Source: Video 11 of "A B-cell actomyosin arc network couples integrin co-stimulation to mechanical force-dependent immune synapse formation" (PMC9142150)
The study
The authors place mouse B cells on glass or lipid bilayers carrying antibodies against the B-cell receptor (a stand-in for antigen), with or without the integrin ligand ICAM-1. They image actin, myosin and antigen at the contact, called the immune synapse, by super-resolution microscopy.

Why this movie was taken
Most of the study uses naïve B cells; this movie belongs to the part on germinal center (GC) B cells. It shows one live primary GC B cell from a GFP-myosin 2A knockin mouse, on glass coated with anti-IgM and ICAM-1 (the main text also lists anti-IgG). No inhibitor is mentioned. Green is GFP-myosin 2A (M2A); magenta is CellMask Deep Red, a plasma membrane stain. Single panel, TIRF-SIM, which images close to the glass. The first 11 movie frames hold a still that includes the membrane stain; the time-lapse then runs every 5 s for 300 s, with a printed clock, played at 10 fps. Scale bar 5 µm.

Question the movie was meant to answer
How is myosin 2A distributed at the synapse of a GC B cell, and how does it behave over time?

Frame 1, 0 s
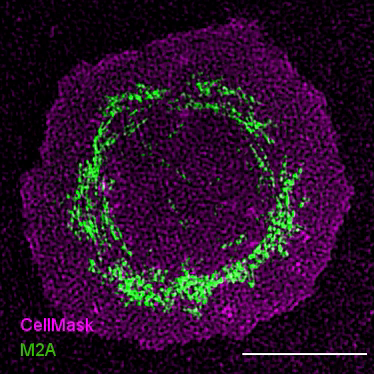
A germinal center B cell has spread against a surface that imitates an antigen-presenting cell: anti-IgM engages its B-cell receptors, and ICAM-1 engages the integrin LFA-1. In naïve B cells and T cells, synapses of this kind have an outer, branched-actin lamellipodium, then a ring of contractile actin arcs, then an actin-poor center. Myosin 2A assembles into short bipolar filaments that pull on the arcs, and inward flow can carry receptor-bound antigen toward the center. Other work has described GC B cells as gathering and pulling antigen in peripheral clusters instead, so whether they build such a ring is a real question.

This cell is already well spread, with CellMask showing a footprint about 13 µm across. Myosin 2A has assembled into a nearly continuous ring, set roughly 2 µm or more inside the membrane edge. The outer band is almost free of myosin, as expected of a lamellipodium, and the center holds only scattered puncta. Within the ring, puncta line up in concentric strands along some stretches and pack into a broad, denser mesh along another, suggesting filaments loaded onto arcs. Actin is unlabelled, so the arcs are inferred, and this still cannot show whether the ring flows or contracts.

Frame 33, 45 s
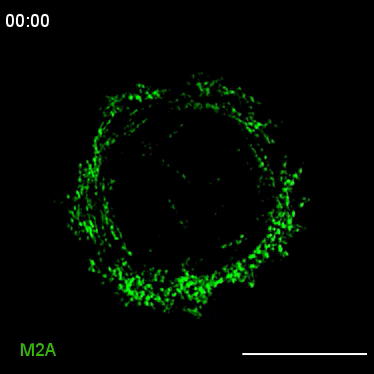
The cell has not moved on: the printed clock reads 00:00, and myosin 2A lies in the same places as in the still, strand for strand. CellMask is simply no longer displayed, so its loss does not mean the membrane has retracted. From here the cell edge has to be inferred from that first footprint.

Myosin 2A seen alone supports the earlier reading. It forms a ring enclosing a sparse center roughly 7 µm across, built of separate puncta rather than one continuous cable. In other cells, such puncta are often the clustered heads of bipolar filaments, about 0.3 µm long. A few faint puncta and short spurs extend outward from the ring, possibly filaments newly assembling where lamellipodial actin gives way to arcs. If so, myosin should appear at the outer side and move inward, whereas a static ring would keep its strands in place. This starting frame cannot yet decide between them.

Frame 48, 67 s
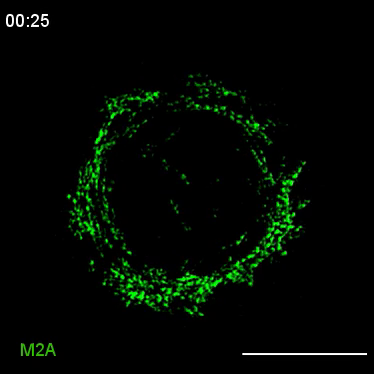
The germinal center B cell draws its myosin 2A ring inward, very slowly, while remodelling the filaments within it. Averaged around the ring, the strands creep toward the center at about 0.08 µm/min, only some 0.03 µm in these 25 s. The sparse center therefore looks equally wide, and recognizable strands, including a short one just inside the lower right ring and the paired strands on the left flank, lie almost where they began. In Jurkat T cells, lamellar actin moves inward at about 36 nm/s [PMC4956410], or 0.9 µm over this time, so flow here is far slower. Myosin may be pulling against adhesions, probably LFA-1 bound to ICAM-1, that hold the arcs back, but nothing here reports tension.

Locally, the two densest clumps in the lower ring loosen into separate puncta and short strands, probably through filament turnover or sliding, though bleaching may add to the dimming. The spur on the right flank persists, and its puncta line up more clearly, with no visible inward delivery yet. Central puncta also persist, so they are not passing noise.

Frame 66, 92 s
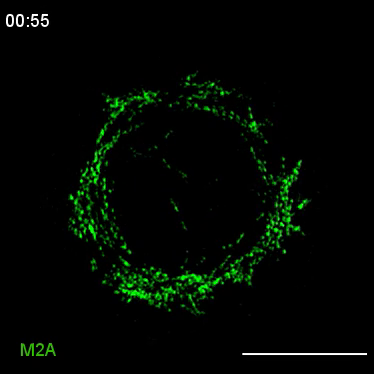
The germinal center B cell keeps contracting its ring at about 0.07 µm/min, too slowly to see in any one strand over 30 s. The movement is inward around the whole circumference, so stage drift cannot explain it, and it is fastest along the lower and lower right ring, at roughly 0.12 µm/min. The more obvious change is local: some myosin 2A is becoming more linear.

Just outside the short strand at the lower right, a second one, roughly 1 µm long, becomes distinct along the ring's inner margin from about 00:45 and persists. It lies where the mesh is moving inward, so it could be an arc peeling off the mesh, or new filaments loading onto an arc already there; unlabelled actin leaves both open.

In the center, separate puncta resolve into short aligned segments along a line about 1.3 µm long, so some central myosin probably sits on a thin actin bundle. At the lower outer margin, a loose cluster becomes a slender radial spur, without visibly feeding the ring. Such alignment fits filaments pulling on anchored actin, though it does not measure tension.

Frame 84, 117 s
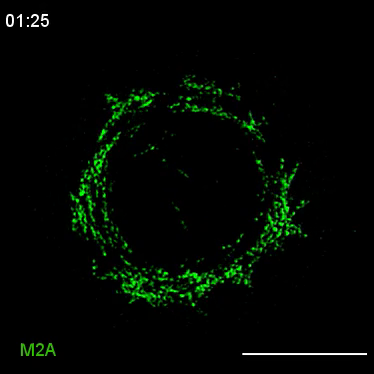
The germinal center B cell continues to tighten its ring, at just under 0.08 µm/min on average, while its myosin 2A becomes more ordered on the left flank. A crowded mesh there gradually resolves into several roughly parallel concentric strands. This flank moves inward more slowly than the right side, so its innermost strand hardly shifts. Filaments are probably redistributing along, or being lost from between, neighbouring actin arcs; with actin unlabelled, arcs drawing into alignment under tension is also possible.

Individual assemblies turn over as the ring creeps. The radial spur at the lower margin breaks up into a few faint puncta without visibly moving into the ring, which weakens the idea that it was feeding it. The second inner strand at the lower right also largely fades. It could have been an arc that lost its filaments, so its loss does not decide whether it was moving inward; the short strand beside it stays recognizable. Central segments dim in place, perhaps partly by bleaching, but another short row becomes clearer in the upper left of the center. Together this fits a contracting ring whose filaments are also exchanged locally.

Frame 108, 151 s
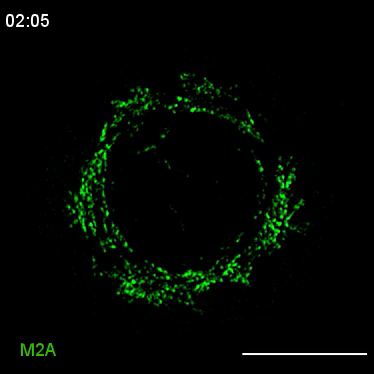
The germinal center B cell is still tightening its myosin 2A ring, not holding it fixed, though the pace is easing to about 0.06 µm/min. The sparse center is now about 6.6 µm across, roughly 0.2 µm narrower than at the start. Movement is fastest at the lower right, about 0.12 µm/min, and nearly absent along parts of the left flank. In a B cell, presumably naïve, filmed elsewhere in this study on the same ligands, myosin moves inward at about 0.15 µm/min, so this ring does the same thing more slowly. Firmer anchorage of the arcs, or weaker contraction, could explain that.

Exchange within the ring continues. The upper left arc thins and breaks into separate puncta, while the left flank's parallel strands partly blend back into a mesh around a persistent inner strand, so the ordering there was not a lasting trend.

In the center, the upper left row fills in to a more continuous segment. The oblique row beside it briefly links up, then loses its inner end, and the lower segments fade almost in place. Myosin filaments are probably binding and leaving thin actin bundles, with some bleaching, as nothing visibly travels in from the ring.

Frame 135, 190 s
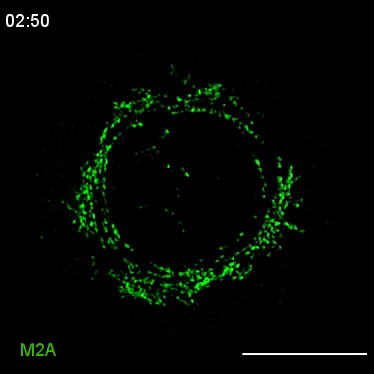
The germinal center B cell goes on tightening its ring at about 0.05 µm/min, and the center shows that its myosin 2A filaments really exchange. The lower central segments, which had nearly faded, partly brighten again close to their old positions by about 02:35, which bleaching alone cannot do. The oblique row also regains its inner end, while the upper left segment breaks into faint puncta. Filaments are probably leaving and rebinding thin actin bundles that stay nearly put, although small movements of the membrane in and out of the TIRF field could add to the flicker.

The inner right strand fills in along its lower stretch, and the patch at the top of the right flank separates into two strands. At the upper margin, the myosin patch splits from about 02:20. Its main part gathers closer to the ring, while its outermost puncta separate outward toward the lamellipodium and dim. Inward flow can carry the first group but not the second, so the outer puncta are probably filaments newly loaded on radial actin, or ones held by adhesions or a local protrusion. A spur has also begun to extend outside the left flank.

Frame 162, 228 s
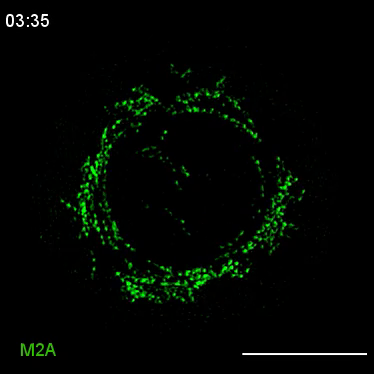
The germinal center B cell keeps drawing its ring slowly inward, at about 0.05 µm/min, while loading more myosin 2A into the center. Central signal rises by about a third in these 45 s although the ring dims, so the gain cannot come from bleaching or a general change in brightness. The upper left segment, reduced to faint puncta at 02:50, fills in again by about 03:10. The inner end of the oblique row strengthens into a short rod near 03:25, then partly weakens, and a few puncta appear just below it. The lower segments nearly vanish around 03:20 and return along much the same line by 03:35, their second recovery. Because neighbouring segments brighten and fade at different times, filaments probably exchange locally on persistent actin bundles; a whole-cell shift in focus would change them together.

At the upper right of the ring, the dense patch spreads into a second concentric row outside the inner arc. Both rows creep inward, so filaments are probably spreading along a neighbouring arc that is itself part of the flow. Between the left flank and lower ring, scattered outer puncta become a row about 1 µm long, while the lower right spur fades.

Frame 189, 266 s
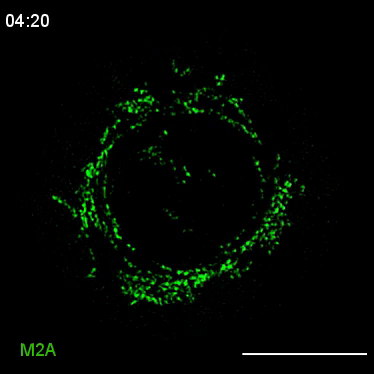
The germinal center B cell still holds an open myosin 2A ring, but inward movement has slowed to about 0.04 µm/min, half its initial pace. The sparse center is now near 6.45 µm across. The arcs may be meeting more resistance, or pulling less as myosin is lost from the ring; bleaching hides how much of that loss is real. On the left flank, the innermost strand draws into a finer, more continuous line by about 04:10, probably as filaments fill gaps along a nearly stationary arc.

Outside that flank, a spur lengthens outward by roughly 0.3 µm by 04:05 and then persists. Filaments are probably loading farther out along radial actin; carriage by inward flow would not move its tip this way. At the top, separate puncta also lie farther out than before. The outer row between the left flank and lower ring loses its middle puncta but keeps its two ends.

In the center, myosin keeps accumulating. The upper left segment spreads from a line into a small cluster, while the lower segments shorten. Central myosin therefore does not always reload along one fixed line, and its actin bundles may also rearrange. A pair of puncta brightens right of center from 04:10, near where faint ones lay in the first minute, with no visible path from the ring.

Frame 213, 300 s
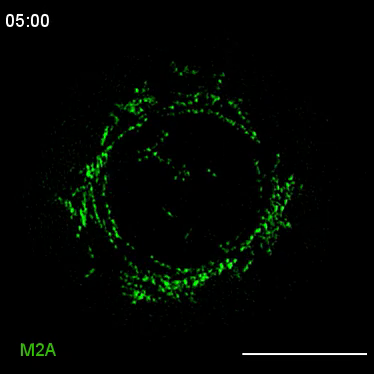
The germinal center B cell ends the recording with its myosin 2A ring open, slightly smaller and better organized along its inner margin. Across the upper left, scattered puncta fill in by about 04:45 to form a thin arc from the left flank toward the top, where another fine row lines up. The left flank's mesh again resolves into parallel strands. Filaments are probably loading onto, or aligning along, concentric actin arcs; the lower mesh thins meanwhile, so organization stays local. Inward movement has almost stopped on the left but continues at about 0.08 µm/min at the lower right.

The center now carries four to five times the myosin signal it had at 00:00, mostly in its upper left, while the lowest segment turns from roughly circumferential to more radial, suggesting reassembly or a shifting bundle.

Over five minutes, myosin forms a persistent, exchanging ring rather than peripheral clusters, and it narrows the sparse center from about 6.8 to 6.4 µm. The pattern changes so little from one 5 s frame to the next that a much faster flow, hidden by look-alike puncta, is unlikely. Tension and antigen transport still need force and antigen measurements.

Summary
A germinal center (GC) B cell, spread on anti-IgM and ICAM-1, engages its receptors and probably LFA-1. In naïve B cells, such contact organizes actin into an outer lamellipodium and inner contractile arcs pulled by bipolar myosin 2A filaments.

Here, the opening still shows a myosin 2A ring about 2 µm inside the CellMask edge, around a sparse center. The ring persists through 05:00 while its assemblies change: lower clumps loosen by 00:25, left-flank strands separate, blend and separate again, and a second row forms at the upper right by 03:35.

Beneath this exchange the ring contracts slowly and continuously. Myosin moves inward around the whole circumference, at about 0.08 µm/min at first and 0.04 µm/min by the end, fastest at the lower right (about 0.09 µm/min overall) and slowest on the left (about 0.03). The sparse center narrows from about 6.8 to 6.4 µm, losing roughly a tenth of its area. Meanwhile myosin signal in the center rises four- to fivefold as the ring dims, so central recruitment is real, while bleaching may explain part of the ring's loss.

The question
Distribution is answered clearly for this cell. The opening still places myosin 2A in a ring between a nearly myosin-free outer band and a sparse center, and 00:25, 02:05, 03:35 and 05:00 show that it lasts. Concentric strands fit myosin on actin arcs, rather than only in isolated peripheral clusters.

Behavior is answered in part. The ring flows inward, which fits contractile arcs, but at about a third of the roughly 0.15 µm/min measured the same way in another B cell of this study, presumably naïve, on the same ligands. With one cell of each kind, this is not yet a difference between cell types. The movie does not measure contractile force, show actin or antigen, or test whether ICAM-1 is needed. Two GC B cells filmed on bilayers in this study, one with central and one with peripheral antigen clusters, show patchier myosin, so one cell cannot show how common the ring is.

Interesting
1. Central myosin returns near earlier sites (02:35, 03:35) and accumulates from about 02:30, mainly in the upper left of the center. Thin actin bundles may form or persist there and recruit filaments. Recurrence and gain are fairly certain, the bundles less so. Image F-actin and myosin together with a membrane reference, to exclude membrane movement within the TIRF field.

2. Some myosin moves or extends outward against the ring's flow. At the top, the outermost puncta split from the patch at about 02:20 and lie some 0.3 µm farther out by about 04:15; on the left, a spur lengthens through 04:05. Myosin may load onto radial actin, or mark local protrusions or retraction structures. The outward shift is clear, its cause is a guess. Image actin and membrane faster, and inhibit formins or Arp2/3.

3. The ring contracts unevenly and slows. Adhesions or arc tension may differ around the cell, and loss of myosin from the ring could weaken pulling. The displacement is well supported, its cause is not. Track actin speckles with LFA-1 and traction force, with and without ICAM-1 or myosin inhibition.

